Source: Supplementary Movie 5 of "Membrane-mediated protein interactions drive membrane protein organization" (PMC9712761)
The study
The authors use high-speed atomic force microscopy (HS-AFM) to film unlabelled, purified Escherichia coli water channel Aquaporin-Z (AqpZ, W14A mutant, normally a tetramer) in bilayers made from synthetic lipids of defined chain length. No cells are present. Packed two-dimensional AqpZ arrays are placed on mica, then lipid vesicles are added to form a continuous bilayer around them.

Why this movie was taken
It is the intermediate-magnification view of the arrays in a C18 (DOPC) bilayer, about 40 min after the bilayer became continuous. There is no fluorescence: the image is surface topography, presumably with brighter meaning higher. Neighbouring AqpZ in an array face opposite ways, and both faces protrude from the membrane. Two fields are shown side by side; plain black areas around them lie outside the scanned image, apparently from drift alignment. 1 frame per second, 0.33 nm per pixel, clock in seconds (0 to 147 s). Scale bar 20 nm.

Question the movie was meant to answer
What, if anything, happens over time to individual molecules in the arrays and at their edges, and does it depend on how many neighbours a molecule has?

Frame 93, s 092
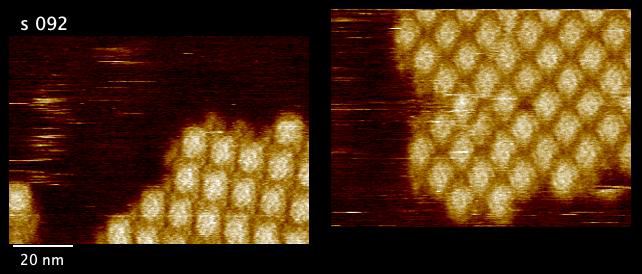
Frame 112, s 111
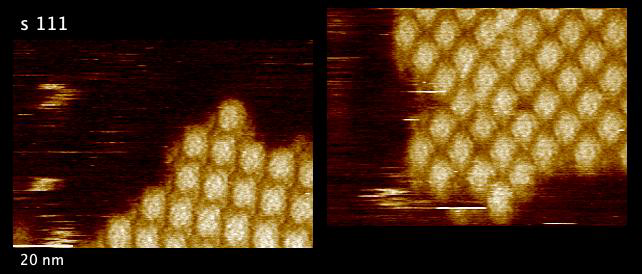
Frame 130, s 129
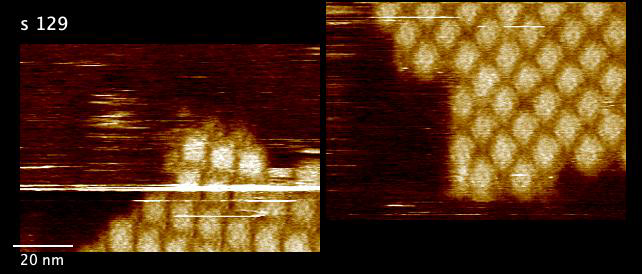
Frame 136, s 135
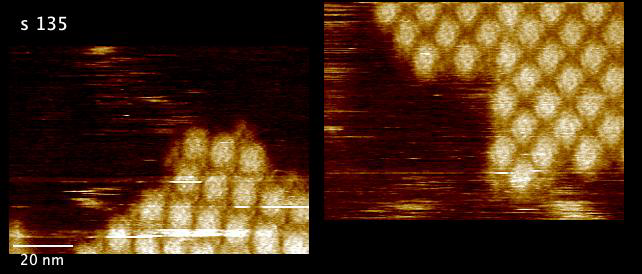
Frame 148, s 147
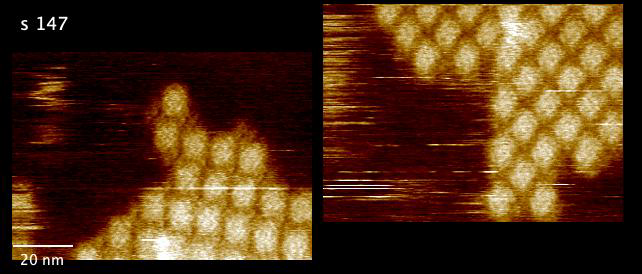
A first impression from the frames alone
About five adjacent tall-facing tetramers leave as a lattice strip within one scan. Seen: the strip is present at 132 s and missing at 133 s, and the new edge is straight and parallel to the old one. Five independent losses in one second are very unlikely at the per-site rates in the notes. Inference: the unit lost is probably a row of alternating up- and down-facing tetramers. It may unzip from one end in under a second, detach as a linear oligomer held by strong in-row contacts, or be dislodged by the tip. In-row contacts stronger than between-row contacts would be unexpected if four-fold symmetry makes the bonds equivalent, so a fast unzipping front or a collective change in membrane energy is also worth considering.

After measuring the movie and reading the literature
An edge patch vanishes within one second
In one event, four tall water-channel tetramers and the lower ones between them left the edge of a membrane array between two one-second scans, more than simulated one-by-one loss at the measured rates produced, but whether they left as a block, unzipped quickly or were dislodged by the scanning tip is untested.

What could not be tested comes first. The cause of this loss needs force, trace/retrace or scan-angle data, which the movie lacks. Several source figures, and the supplement's figures as images, were not opened before calls ran out.

AqpZ tetramers form a square lattice with neighbours facing opposite ways and exchange with the bilayer at the array edge. The source paper analyses this as single molecules whose lifetime depends on neighbour number. The question is whether one loss at 132-133 s fits that picture.

Seen: between frames 133 and 134 four tall tetramers, and apparently the lower ones between them, disappear from two adjacent edge columns; a fifth tall one flickers and is gone one frame later. Strict counting gives eight sites and a separate area measure 7.4 tetramers. Some low-site losses may be tip halo, so four tall is firm and eight is the upper reading. The lattice is unmoved and the gap stays open. Two columns left, so special contacts within a row are not supported.

This is one event. Only 1 of 22 tall-loss clusters in this field has more than two tall molecules, and only 1 of 80 loss regions in the main movie exceeds 6 tetramer areas. Neither of the two other movies scored has a verified match.

Simulated one-by-one loss from the true shape gave no eight-site loss in 4000 trials or 1500 trials with rates measured here. That bounds the chance over the whole movie only to about one in ten, and the event was chosen afterwards. Four-site losses are expected about once per movie, so the smaller column loss at 128-129 s is ordinary. The speed-up needed is model-dependent: 20- to 50-fold confined to the strip, but tenfold in two-neighbour loss along the whole edge gave eight in 43% of trials. Rebinding was not modelled. I put correlated loss at about 85%.

Inferred: a cascade, a block that broke up, or tip help. Small free arrays move as units in Movies 4 and 7, but the bay in frame 134 holds mostly one-tetramer-wide streaks and no block. The strip crosses the scan lines, which fits tip help; yet scan noise was not raised beforehand, multi-tetramer gains also occur, and some large area losses lie along the bottom edge. None of these mechanisms is established.

The source passages and Fig. 2 do not report the event; Fig. 2c stops at 107 s. Five searches found no strip loss; the nearest other paper opened, PMC12412613, shows cluster exchange in related proteins.

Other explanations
(1) Spontaneous block release, about 25%. For: a small free array in Movie 7 moves and docks as a unit (frames 201-211) and a small array in Movie 4 deforms into a narrow strip, gone by frame 111. Against: neither was seen leaving an edge as a strip; frame 134 shows no intact block, and bright runs have median width 20 px (about one tetramer) against 43-46 px for the strip. Frame 135 has runs up to 72 px, so fragments are possible.
(2) Spontaneous fast unzipping with hidden exchange, about 25%. For: brief tetramer-width occupancy of vacated sites (frame 134 y 177-187; frame 135 y 97-117); a modest rise in two-neighbour rate would suffice on the whole edge. Against: such rates applied everywhere would dissolve edges that in fact persist.
(3) Independent losses at ordinary rates, about 12%: see limits above.
(4) Special in-row contacts: not supported; two columns went.
(5) Drift, splice or display artefact, under 3%: lattice unmoved, gap persists.

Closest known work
PMC9712761 (source, opened): nearest; same arrays and edge exchange, analysed as single-molecule events. What is left as new is one multi-molecule loss inside one frame. PMC12412613 (opened, keyword passages): nearest other paper; FocA and GlpF clusters by HS-AFM with associations, dissociations and rearrangements, no strip loss in the passages read. PMC7496922 (abstract only): HS-AFM scanning can break weaker streptavidin-biotin binding; different system, supports tip help as plausible. PMC11368405 (abstract only): AQP0 square arrays, no edge kinetics in the abstract.

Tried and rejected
First mask test required two empty frames and split the event to 2.0 tetramers because streaks refilled the gap; three-frame voting gave 7.4. Slow-scan direction and loss order: too few half-imaged molecules, mixed. Movie 4 automated scoring gave equally large false gains and losses from background. Movie 7's 5.9 and 4.1 losses are a free small array moving or leaving the field, and its 5.6 gain is that array docking. The right field's bottom-edge loss of 4.7 (54>55) follows a 3.9 gain in the same place (52>53) and was not lattice-verified. One simulation setting crashed and was rerun differently. Withdrawn from my first draft: that all large losses are vertical columns, and that a 20- to 50-fold rate rise is required.

